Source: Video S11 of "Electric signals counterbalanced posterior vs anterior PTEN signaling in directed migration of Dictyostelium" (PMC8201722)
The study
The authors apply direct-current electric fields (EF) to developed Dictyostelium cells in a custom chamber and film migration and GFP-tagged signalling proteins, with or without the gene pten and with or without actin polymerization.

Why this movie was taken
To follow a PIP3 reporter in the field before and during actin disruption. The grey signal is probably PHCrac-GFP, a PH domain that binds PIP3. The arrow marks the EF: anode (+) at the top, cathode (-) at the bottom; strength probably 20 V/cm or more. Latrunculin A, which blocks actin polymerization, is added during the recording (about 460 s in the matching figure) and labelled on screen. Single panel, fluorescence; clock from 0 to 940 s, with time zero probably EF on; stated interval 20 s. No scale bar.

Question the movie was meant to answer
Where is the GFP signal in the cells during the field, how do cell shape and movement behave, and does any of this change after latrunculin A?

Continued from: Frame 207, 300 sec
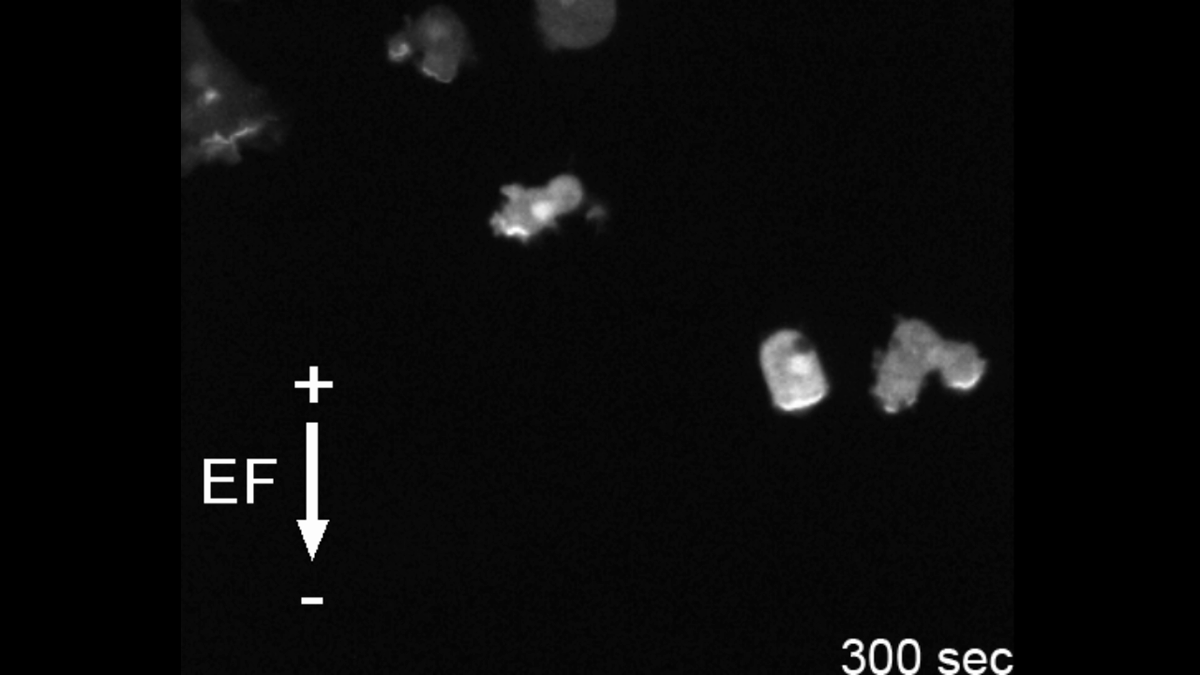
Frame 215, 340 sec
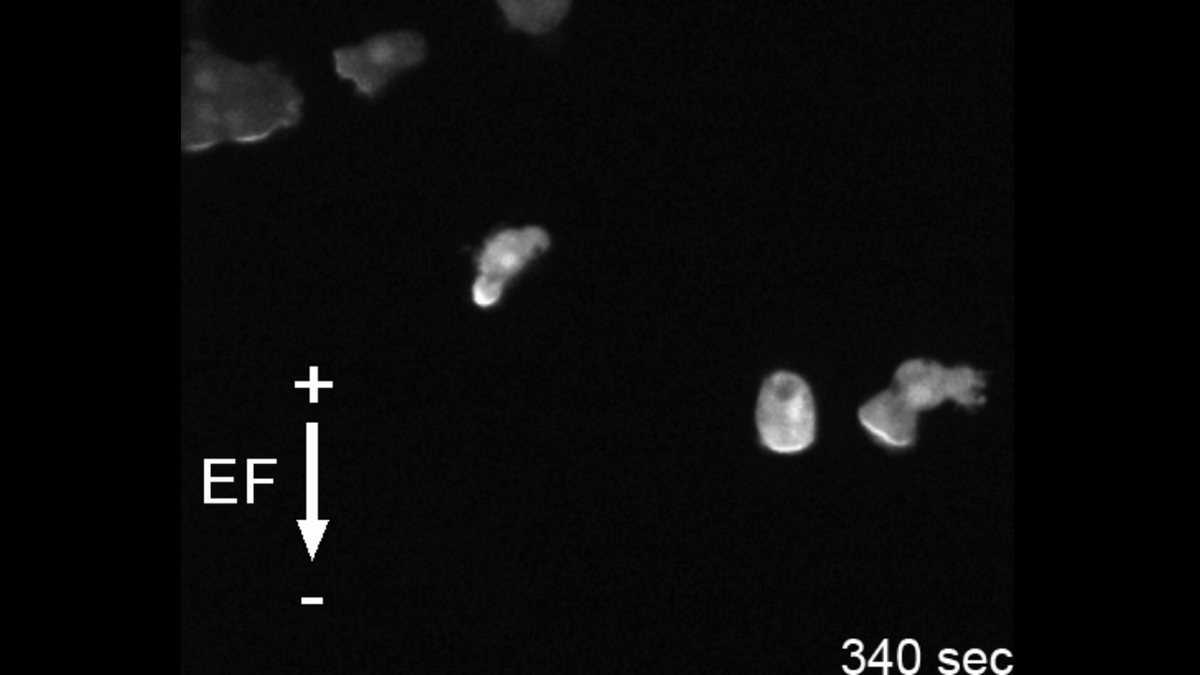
The angular cell's two fronts swap dominance again, and this time the cathodal one wins. At 320 s its larger lobe has shrunk to a small reporter-rich knob on a thin link, while the smaller lobe's crescent has turned sideways. By 340 s a fan-shaped cathodal front carries a sharp crescent, and the sideways arm is frayed and has lost its reporter. The nearly lost lobe probably kept enough local signalling to restart, or the field favoured a new front there.

The knobby cell gathers its reporter at one cathodal corner, then pushes out a rounded lobe capped by it, turning toward the cathode. The oval cell needs no such correction, advancing steadily behind a single crescent.

The newest dim cell loses its side lobe and moves mainly across the field, its front becoming notched and weakly lined. The other dim arrival spreads sideways, its jagged ribbon becoming smooth cathodal crescents with little advance. The broad cell slips farther out of view anodally, still without a crescent.

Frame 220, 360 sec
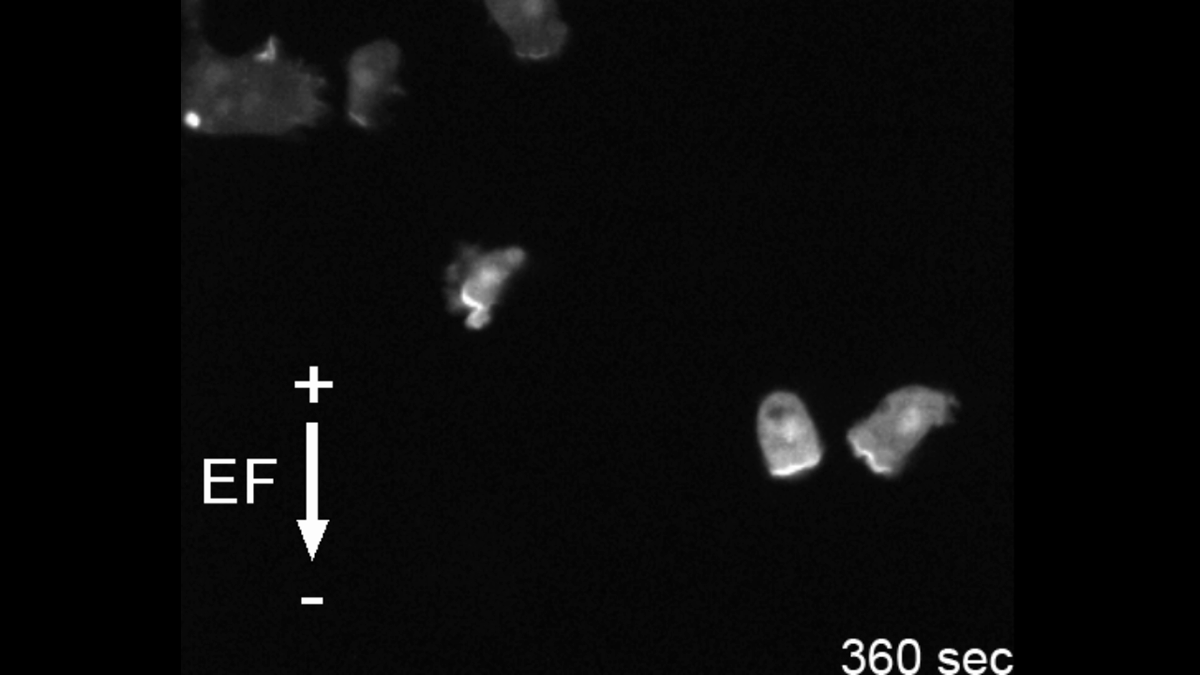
The broad cell, the longest holdout, now reverses: it advances back into view toward the cathode with a thin reporter line along that edge, its first convincing sign of PIP3 recruitment. It had been drifting anodally since before the field began, so its delay fits a field signal that must overcome strong existing polarity rather than a cell unable to respond. The newest dim cell also turns, lengthening along the field behind a reporter-lined cathodal tip.

The angular cell completes its choice of front. Its sideways arm merges into the body, leaving a frayed trailing end, and one notched cathodal front keeps the reporter, so the losing arm has become the rear. The oval cell straightens its front and tapers behind as it advances. The knobby cell's rounded cap becomes a kinked reporter line with a small lobe beyond, while dim side lobes appear, perhaps blebs or ruffles.

The other dim arrival runs against this trend: its cathodal crescents vanish, leaving an intense spot at one cathodal corner, perhaps a macropinocytic cup, and a reporter-rich anodal projection. The field thus biases PIP3 sites without strictly confining them.

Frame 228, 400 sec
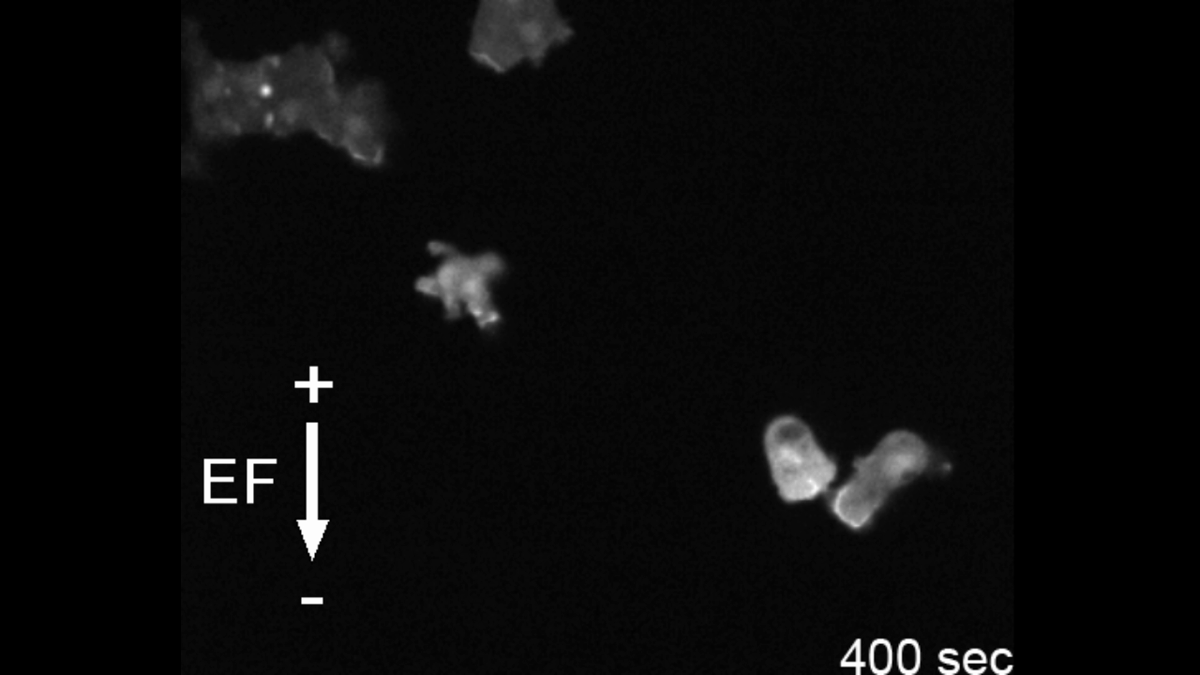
The PIP3-rich fronts weaken in two cells, yet the cells keep advancing or facing the cathode. The oval cell's crescent first spreads from its cathodal edge up the flank facing the approaching angular cell, then shrinks by 400 s to a short patch just inside that same flank. The surviving patch is on the side nearest the neighbour, so local inhibition by contact is a poor explanation; normal turnover or slight defocus fits better. The angular cell keeps a narrow cathodal front, its reporter now wrapping onto the flanks, including the one facing the oval cell, while its frayed rear thins to a strand with a small remnant.

The knobby cell rebuilds one long crescent at 380 s, then loses it and becomes star-shaped with reporter at the cathodal arm's tip. No latrunculin label is shown, so this is probably spontaneous remodelling.

In the large dim arrival, the anodal projection becomes a round spot that moves inward, supporting a macropinocytic cup that closed. Its cathodal spot disappears by 400 s. The newest dim cell meets it but keeps a reporter-lined cathodal tip, and the broad cell continues cathodally.

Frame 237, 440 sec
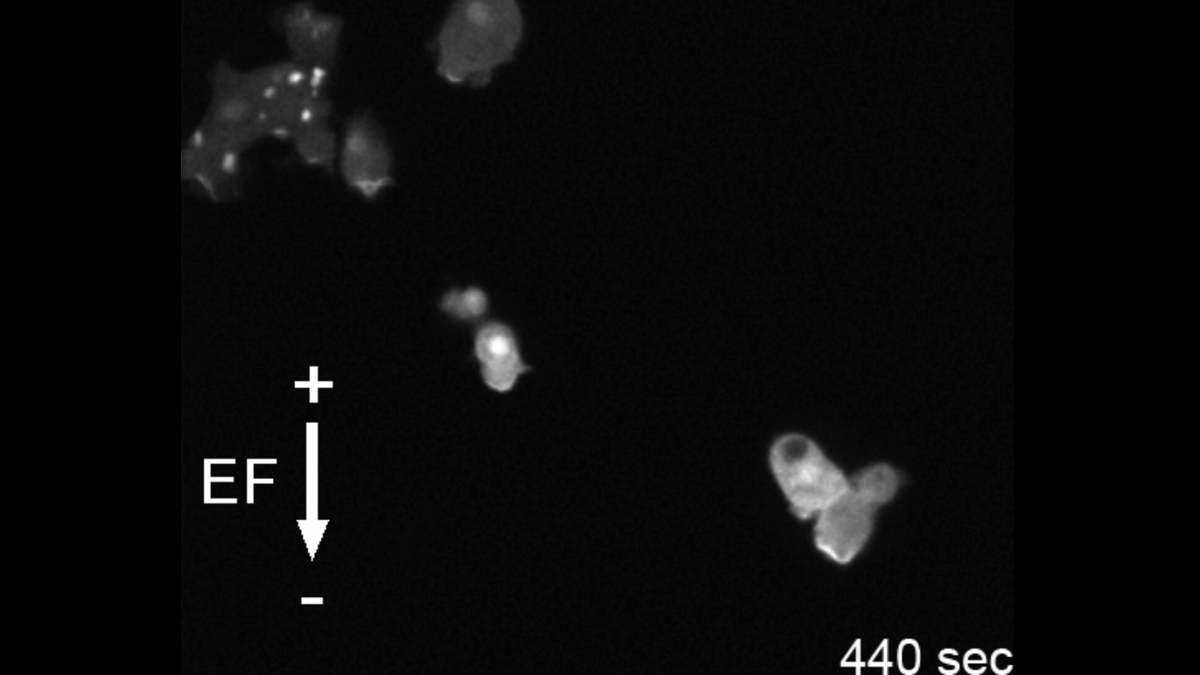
The knobby cell pulls itself in two along the field. Its star shape becomes two lobes joined by a thin neck at 420 s, with small blebs or fragments at its anodal side. By 440 s a small anodal piece looks separate from a larger cathodal body holding a round bright spot, probably the nucleus. The front may have torn away from a stuck rear, though division or an unseen thin bridge remains possible.

The oval cell rebuilds a reporter line along its cathodal edge at 420 s, even where that edge abuts the angular cell, so touching a neighbour does not at once suppress PIP3. By 440 s it is pressed against the angular cell's side and the line has faded, leaving small knobs; broad contact may block the front, or this may be ordinary turnover. The angular cell regains a strong cathodal PIP3 crescent and advances while its rear rounds behind a narrow waist.

The newest dim cell turns sideways at 420 s, then re-forms a reporter-lined cathodal tip and breaks away. Its neighbour gains several shifting bright spots, probably macropinosomes. The broad cell rounds up, keeping a short cathodal patch. With no latrunculin label yet, these fronts are the actin-intact comparison.

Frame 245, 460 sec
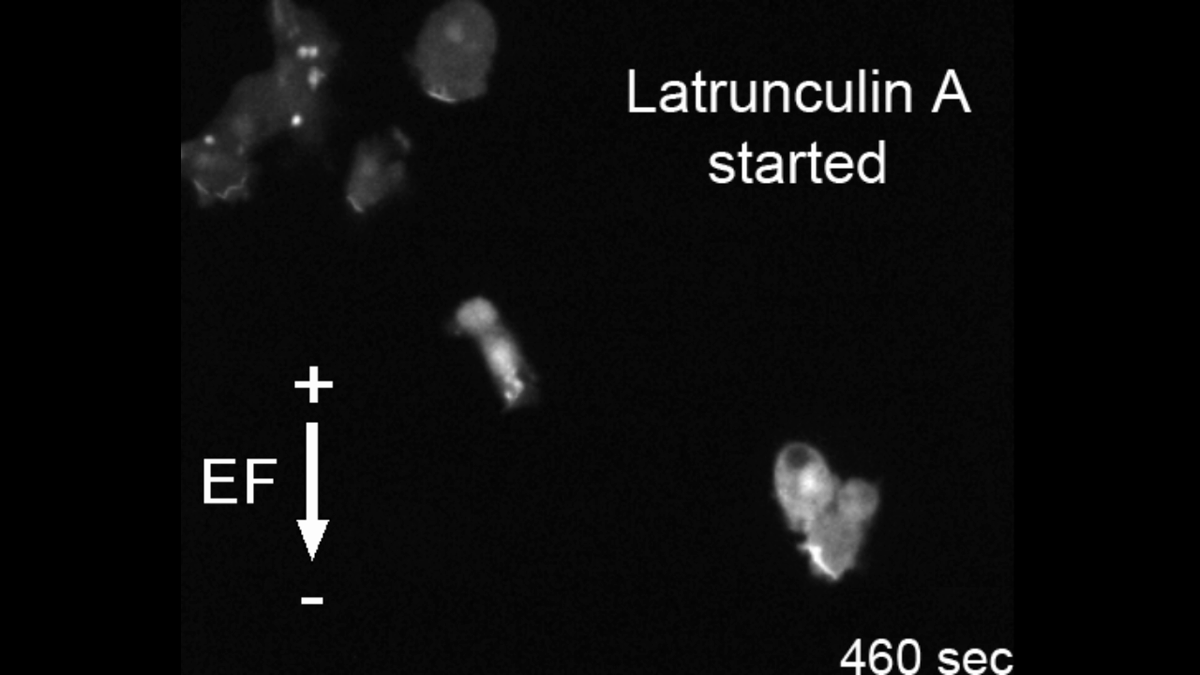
Latrunculin A is announced at this clock time, but the amoebae still behave as actin-intact cells, so this is the last baseline or the first moment of exposure. The drug must still reach and enter the cells, then sequester actin monomers so that existing filaments shrink without replacement.

The PIP3-rich fronts remain mostly cathodal. The angular cell advances behind an intense, jagged crescent that now runs up the side toward the oval cell, while the oval cell turns along the field, still without a crescent. The broad cell moves cathodally with a clearer thin crescent. The newest dim cell narrows its reporter to one cathodal corner and gains a separate anodal lobe. Its neighbour stretches out, with scalloped reporter lines at its cathodal end and fewer presumed macropinosomes.

The knobby cell's two pieces now appear joined, so the tearing suggested at 440 s was probably a thin or out-of-focus bridge, although renewed contact is possible. Its cathodal tip carries small reporter patches behind a dim lobe.

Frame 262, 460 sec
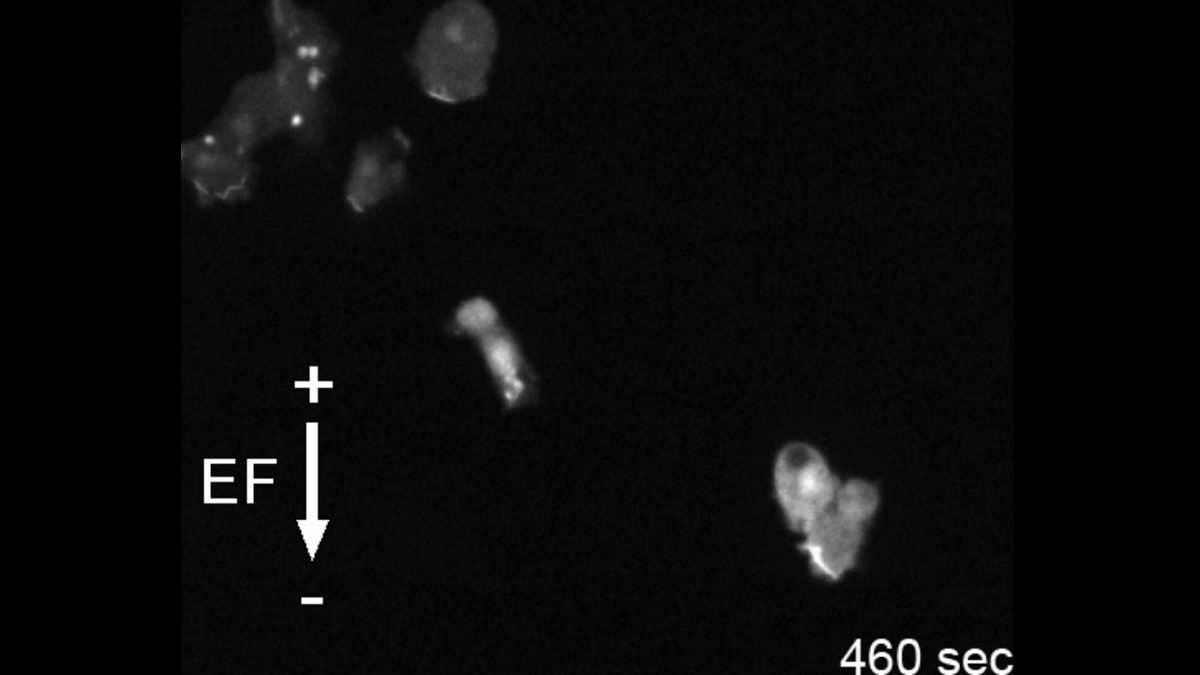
The amoebae show no response to latrunculin A yet, because no biological time has passed: the clock still reads 460 s, and every lobe, reporter-lined front and presumed macropinosome is exactly where it was. Losing actin would freeze crawling, but it should also make cells round up and lose their pseudopods over tens of seconds. The angular cell's jagged PIP3-rich front and the other cells' stretched or lobed shapes are all still present, so this stillness is a held image rather than drug-induced arrest. The latrunculin label disappears as an annotation, which does not mean the drug was removed.

This image therefore remains the reference for what follows: mostly cathodal PIP3 on cells whose shapes still depend on actin. The test is whether that PIP3 bias outlasts the pseudopods.

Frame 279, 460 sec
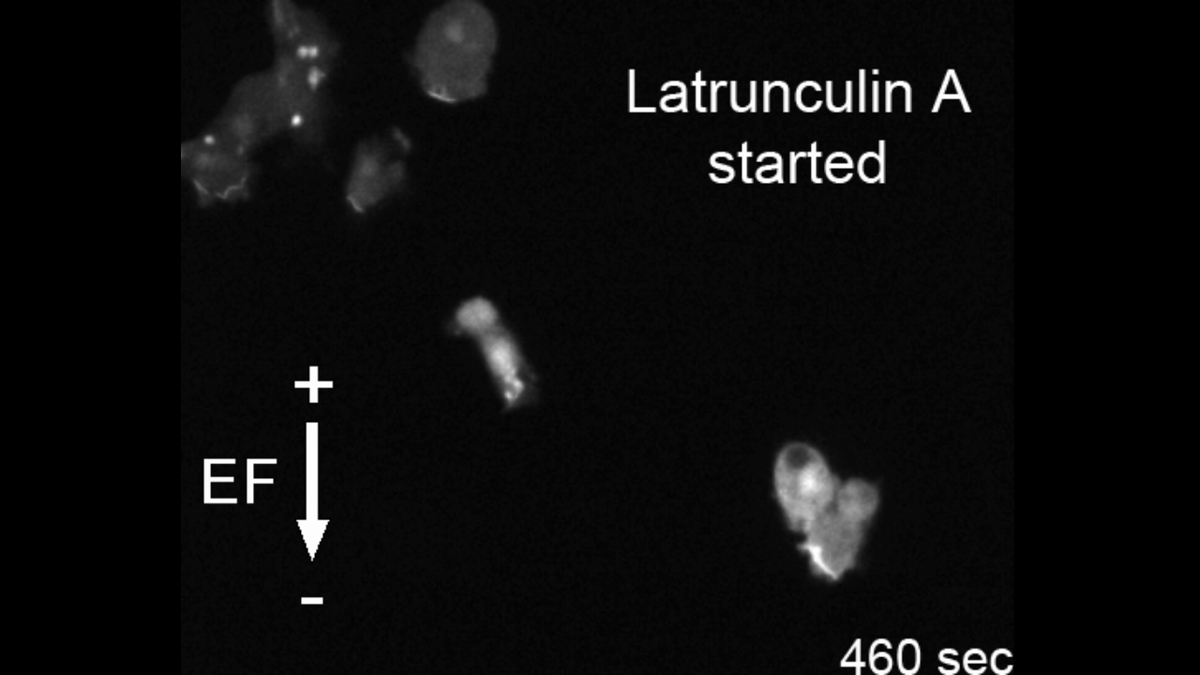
The amoebae are unchanged: this is still the held 460 s image, with every PIP3-rich front, lobe and presumed macropinosome exactly as before. Only the latrunculin label has returned, blinking as the field arrow did at clock zero, so it does not mark a second dose or a washout. No time has passed in which the drug could deplete actin monomers, so neither resistance to latrunculin nor an effect of it can be read from this frame.

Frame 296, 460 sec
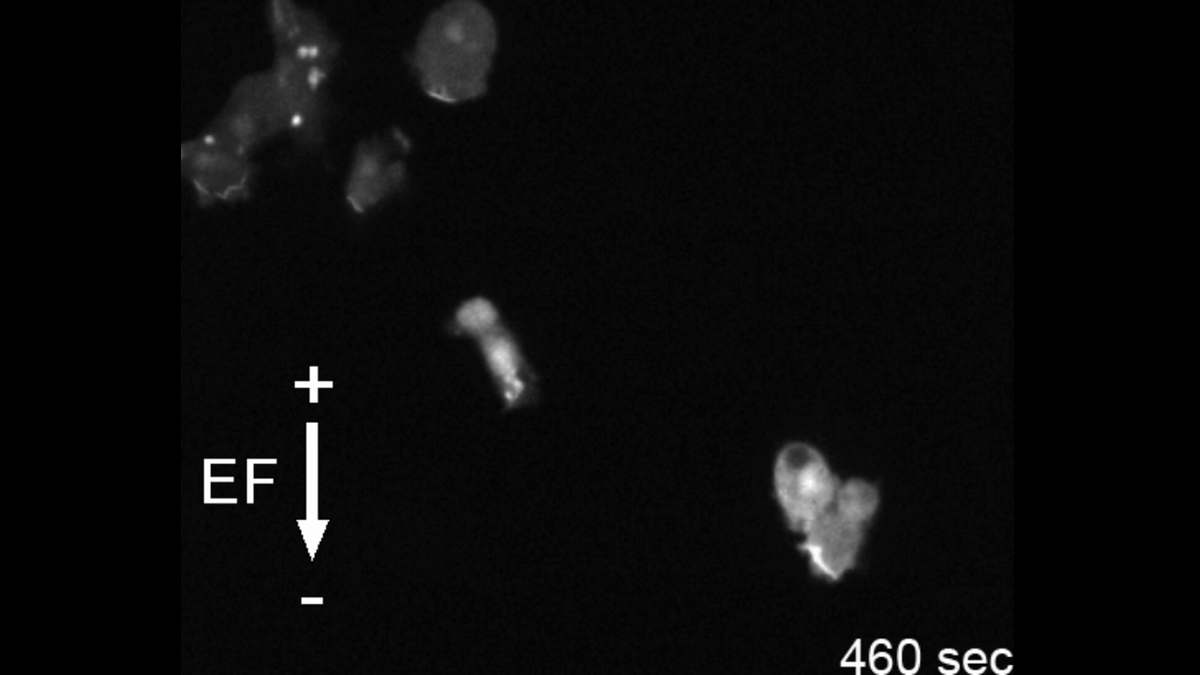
The amoebae still have not changed: the clock stays at 460 s, and every PIP3-rich front, lobe and presumed macropinosome matches the held image, with only the latrunculin label blinking off again. The cells therefore remain at the actin-intact reference point, and nothing about the drug's action, or the persistence of PIP3 without actin, can be inferred until the clock advances.

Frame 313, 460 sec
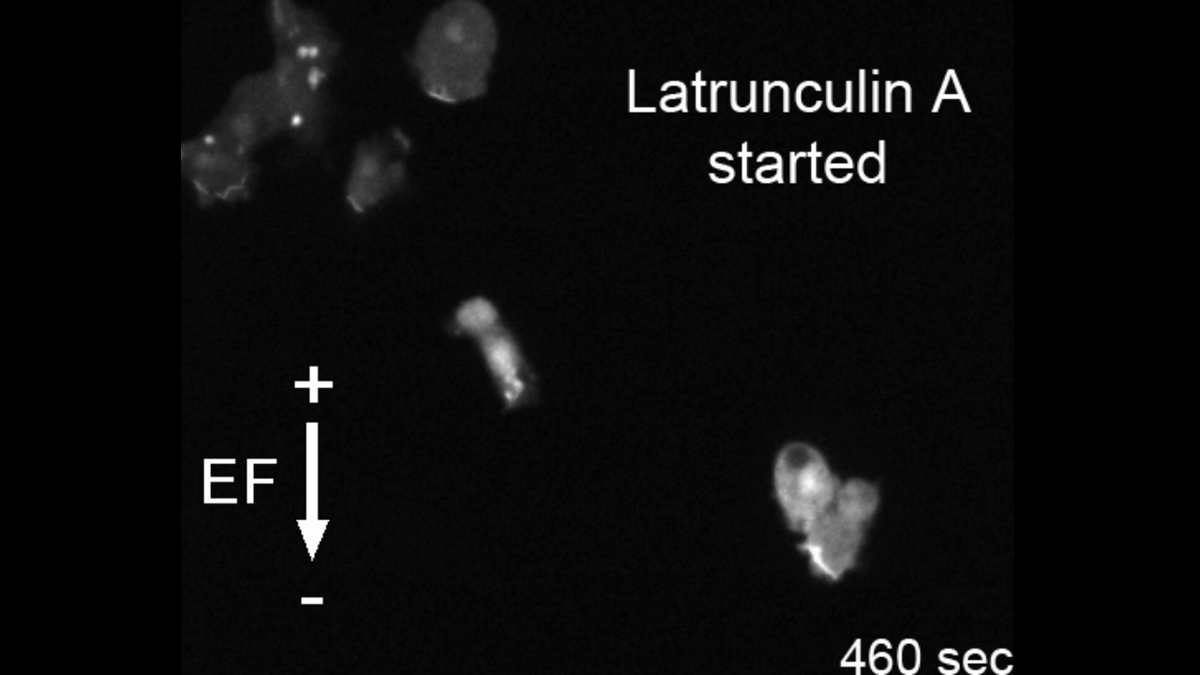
The amoebae remain at the actin-intact reference point: the clock still reads 460 s, and every PIP3-rich front, stretched body and presumed macropinosome is unchanged while the latrunculin label blinks back on. Because no biological time has passed, the persistence of cathodal PIP3 here says nothing yet about whether it can survive without actin polymerization.

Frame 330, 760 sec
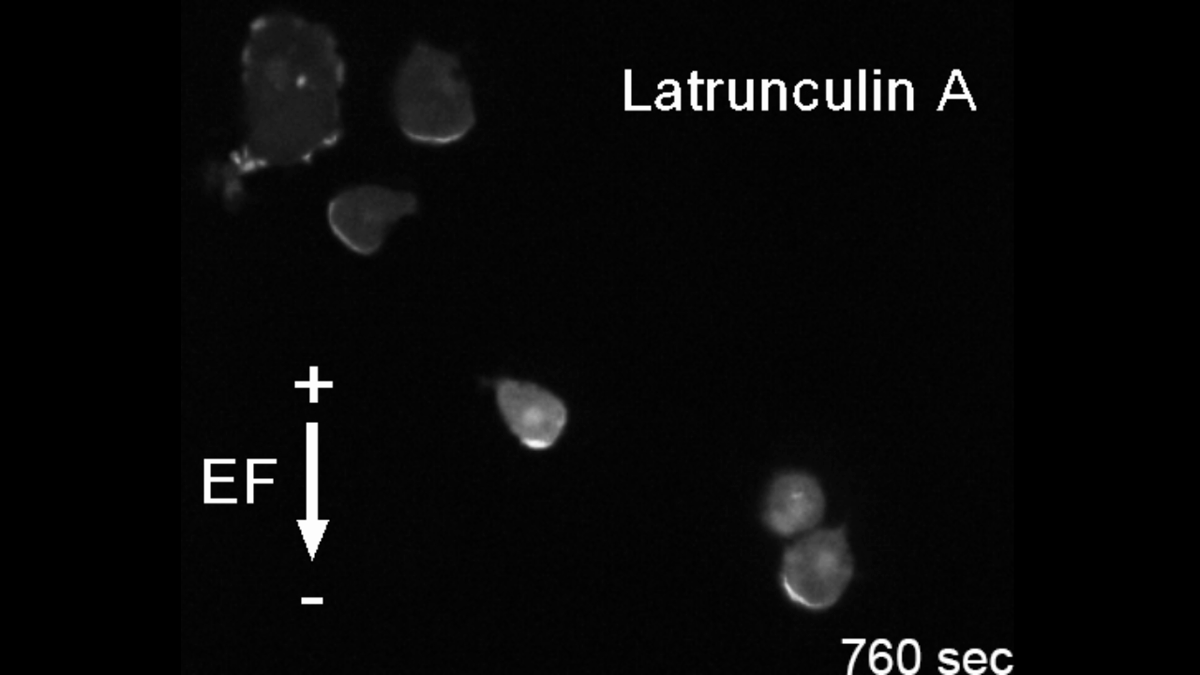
Latrunculin A has now had about 300 s to act, and PIP3 polarity outlasts the pseudopods. The amoebae have lost most lobes and frayed edges and become smoother and rounder, as expected once actin stops polymerizing. Each has moved at most about a body length, far less than with actin intact, but the clock jumps from 460 to 760 s, hiding when they slowed.

The angular, broad and knobby cells still hold reporter crescents facing the cathode, now smooth rather than jagged. The field therefore probably biases PI3K/PTEN signalling without needing protrusion, while actin normally breaks up and reshapes the patches. Tapered ends suggest residual cortex or adhesion.

The response varies: the oval cell has rounded without a crescent, the newest dim cell's spans its side and cathodal edge, and its larger neighbour has patches around its margin, most intense cathodally. That neighbour keeps few internal spots, consistent with stalled macropinocytosis. The knobby cell is one body, further weakening the idea that it divided.

